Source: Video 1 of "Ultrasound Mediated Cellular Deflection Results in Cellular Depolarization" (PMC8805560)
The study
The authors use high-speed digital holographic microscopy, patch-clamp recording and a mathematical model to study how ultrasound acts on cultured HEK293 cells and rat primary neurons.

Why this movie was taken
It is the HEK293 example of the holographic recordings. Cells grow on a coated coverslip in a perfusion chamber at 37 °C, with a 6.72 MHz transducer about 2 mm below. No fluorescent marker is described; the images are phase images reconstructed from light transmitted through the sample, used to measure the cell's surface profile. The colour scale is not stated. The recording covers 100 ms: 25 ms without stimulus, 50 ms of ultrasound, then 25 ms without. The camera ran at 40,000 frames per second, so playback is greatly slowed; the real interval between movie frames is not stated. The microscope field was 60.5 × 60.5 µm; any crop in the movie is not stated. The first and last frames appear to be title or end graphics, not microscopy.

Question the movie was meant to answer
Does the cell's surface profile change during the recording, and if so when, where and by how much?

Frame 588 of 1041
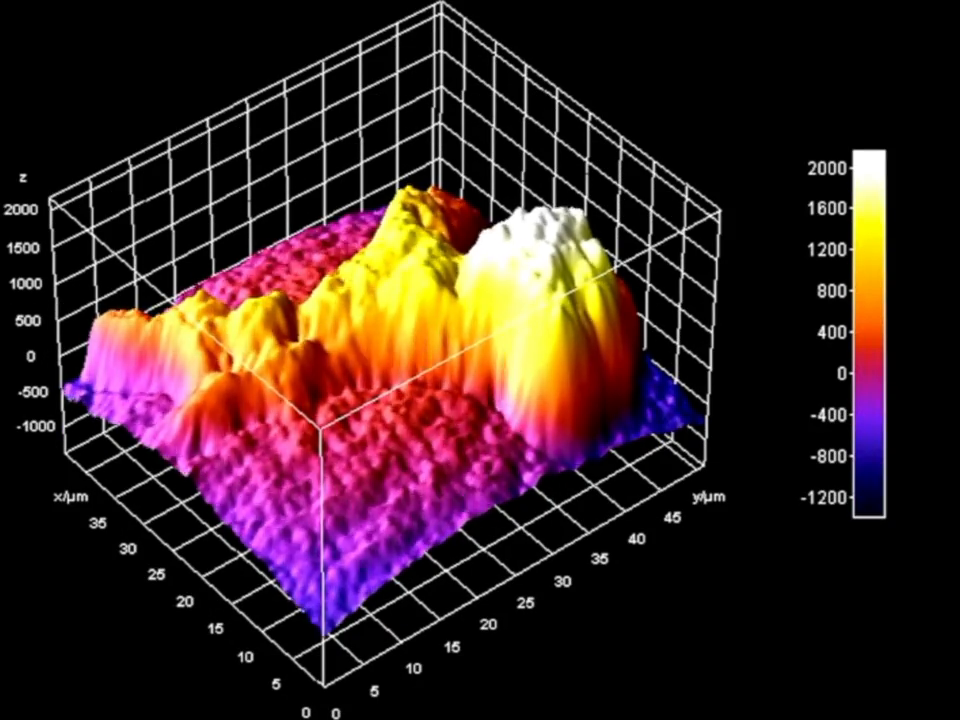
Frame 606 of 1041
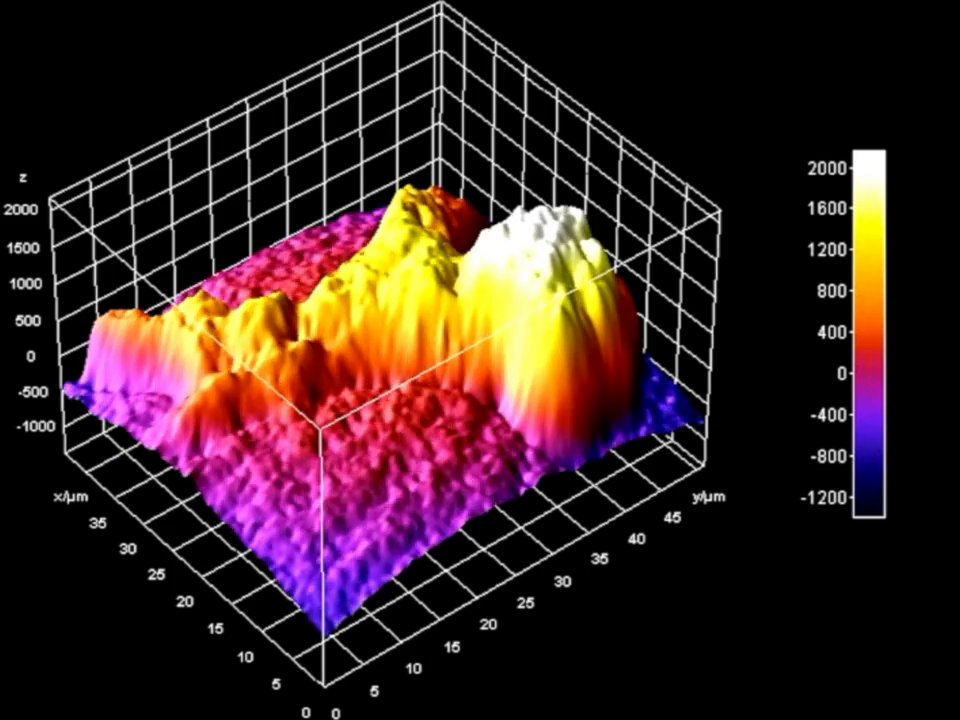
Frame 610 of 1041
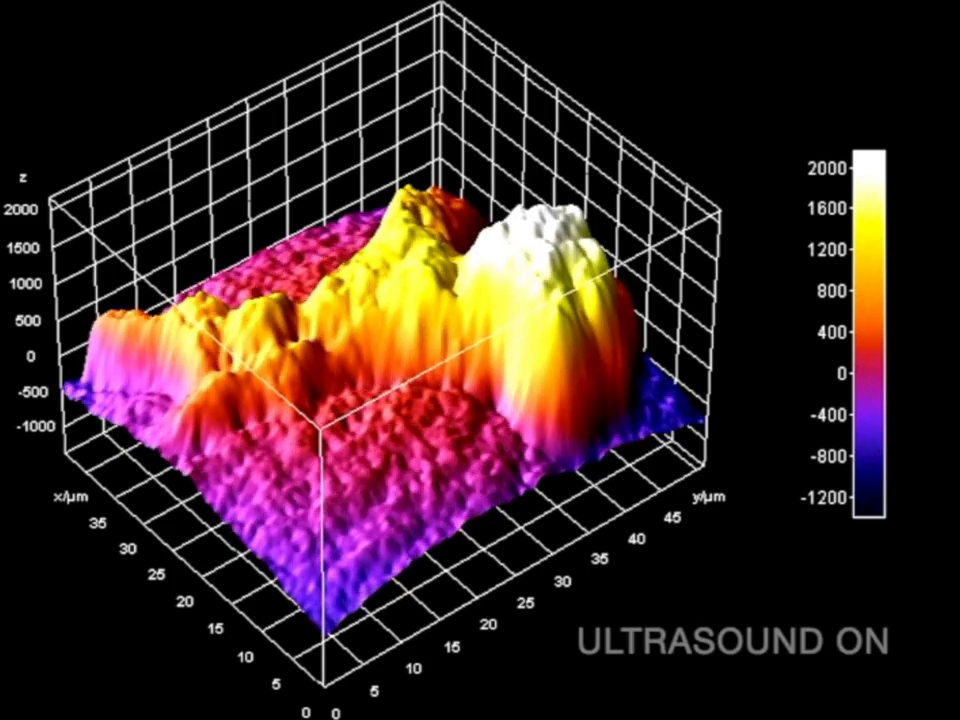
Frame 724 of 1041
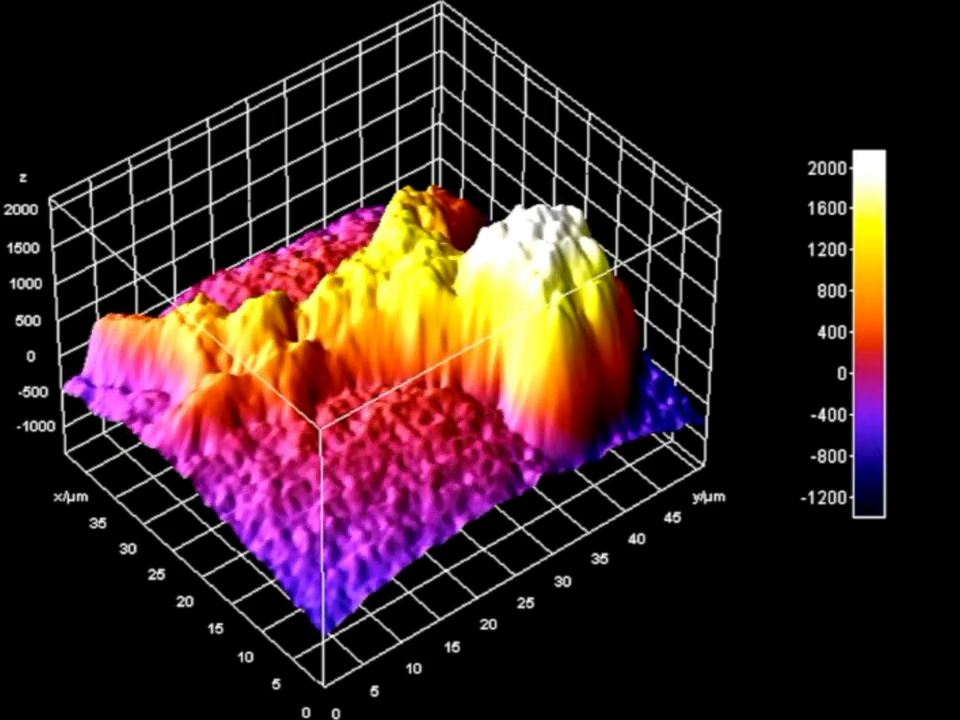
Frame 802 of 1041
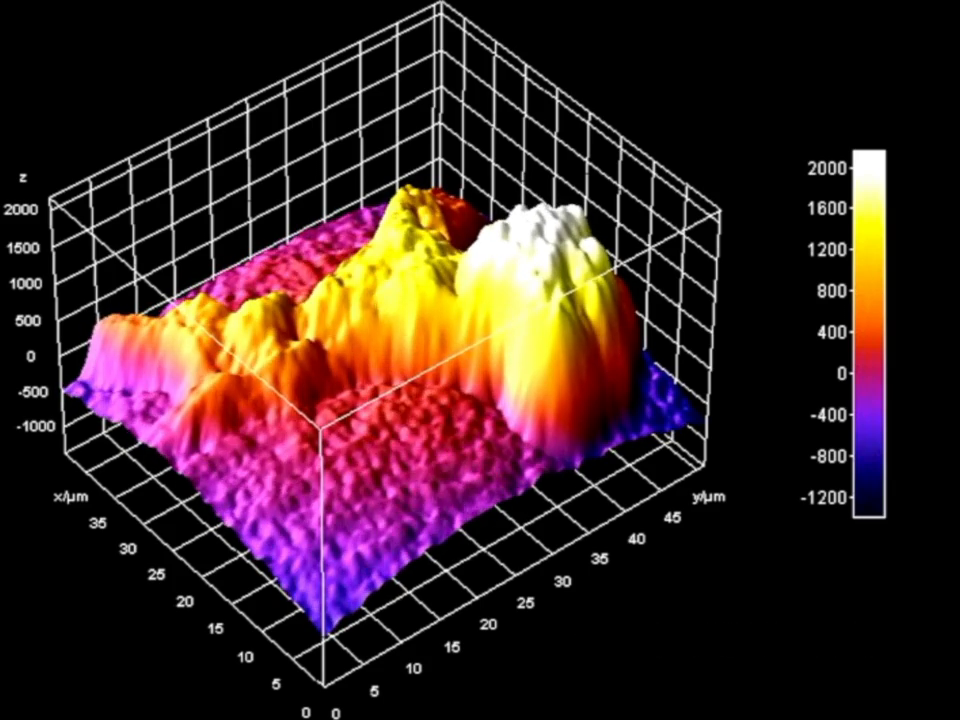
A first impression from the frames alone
Dome pulses about four times at a steady slow rate instead of stepping up and holding. Seen: the summit swells near frames 613, 639, 665 and 689-697, by roughly 50-80 scale units on average against a baseline flicker of about 3. The swells do not clearly shrink, and they stop together. Known: a constant radiation force on a viscoelastic cortex and cytoplasm should give a step or creep, and free ringing should decay. Inference: sustained pulsing needs a periodic drive, a maintained fluid or coverslip oscillation, or sparse sampling of a faster vibration. If it is real cell motion, the membrane is loaded cyclically on a millisecond scale, which could matter for stretch-gated channels and capacitive current.

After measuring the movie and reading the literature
One cell image sways rhythmically during ultrasound
In one recording, the image of the tallest cell rises and shifts sideways four times at a regular slow rhythm during ultrasound, on top of a creeping rise; a different part of the same field shows a similar rhythm after the labelled burst, so a shared wobble of bath, support or optics is as good an explanation as motion of the cell itself.

What is missing comes first. The claim that this cell is rhythmically moved by ultrasound needs a cell-free coverslip, a sham, repeat bursts and the 40 kHz data. None is available. One test I could run came out partly against it: the left lobe of the same field oscillates at 28-29 frames after the labelled burst.

What is seen is solid but small in number: one dome, one burst, four pulses. The outline of the tallest cell peaks at 613, 639, 665 and 689-697, with a period of 26.3 +/- 0.3 frames and no damping. Before the burst it has no such rhythm, and afterwards none is significant. The white cap enlarges at all four peaks. So the first reader's pulses are there.

The description needs two changes. The troughs climb and an offset of 20-30 units remains, so there is creep as well as pulsing. And at 4 of 4 peaks the dome's body shifts 3-5 pixels left and its right shoulder drops, so the change is a lean plus apparent thickening, not simple swelling.

During the burst the motion is local: ground edges, neighbouring peak, back sheet and lobe do not follow. That rules out a uniform phase offset, not defocus or image shift. Published profiles rise at the substrate too. The lobe rhythm then suggests something shared by bath, support or optics, yet the two places do not oscillate together, which a simple shared drive would not predict. I therefore leave the cause open, slightly favouring real rocking of a poorly anchored cell on a disturbed support or fluid.

The rate is uncertain. The neuron clip matches the stated timing; this one does not, its burst being a third of the clip. The rhythm is about 150 or about 115 Hz, and an alias of faster motion cannot be excluded.

The neuron movie shows no rhythm, but injected pulses show that the test would miss one of the same relative size. It neither supports nor refutes repetition.

The paper gives maximum deflection, not a time trace; its simulated ringing is over ten times faster and dies in about 3 ms. Lipid bilayers ring at 900-1400 Hz and damp. What remains new is a slow, undamped modulation in one recording, of unknown cause. No cyclic membrane stretch or channel effect was tested. The existing full-rate data, with lateral and vertical traces of dome, lobe and bare ground, would decide it.

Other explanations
1. Optical or reconstruction effect (defocus, image shift, refractive-index change in the medium, unwrapping), largest on the steepest object: about 0.35, raised because the lobe rhythm outlasts the labelled burst. For: transmission phase; Figure 1g-i stimulus profiles are lifted at the substrate ends too, by eye roughly 100, 30 and 400 nm. Against: a uniform offset or gain would move ground and neighbour, and neither follows.
2. Alias of a faster vibration: about 0.12. The clip keeps about one in 10-13 camera frames; 6.72 MHz / 40 kHz = 168 exactly, so a small mismatch could beat slowly. Against: one-sided motion, and exposure averaging of the carrier. A smooth waveform does not exclude it. Not testable from this file.
3. Free membrane ringing as in the source model: about 0.05. Model: about 0.5 ms, gone in about 3 ms.
4. Noise, codec or display scaling: < 0.03. Axes fixed; two measures agree; the frame-601 jump occurs in both movies and precedes the motion.

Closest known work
PMC3806737 (Prieto 2013; passages opened), nearest measurement: steady ultrasound makes artificial lipid bilayers oscillate, seen by vibrometry and capacitive current. Differs: 900-1400 Hz, damped within about 6 ms, at on and off, cell-free bilayer.
PMC8805560 (source, opened): same recording; predicts slow oscillation, shows no measured time course; model ring over ten times faster and damped.
PMC9440119 (passages opened): beating radiation force from deliberate close tones, a few Hz, microchannel; nothing shows two tones here.
PMC7804118 (search opening only; not opened): streaming shear and Piezo1.
Left as new: an undamped 26-frame (about 115-150 Hz) modulation of one HEK293 dome's phase image during one burst; cause unknown.

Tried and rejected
Uniform height offset or gain: rejected. Spliced or duplicate frames within the clip: none. Pure swelling: rejected as the full account. Pure slide at constant height: unlikely, the cap area grows up to 20%, but perspective may add to the apparent rise. Dome rhythm after burst: not found for the dome mean (p = 0.15); its middle third gives p = 0.03 at 39 frames, a different period.
Measurements against my reading: left-lobe rhythm after the burst; right tip r = 0.36; neuron test underpowered; my first AR(1) test flagged slow pre-stimulus drift in both movies, so I replaced it with a band-limited one; that still gives p = 0.025 for one ground edge before stimulus, about what 33 tests would give. The first cap box was clipped; the wide-box measure agrees. One lobe and dome column scan catches grid lines. Two scripts failed part-way and were rerun.

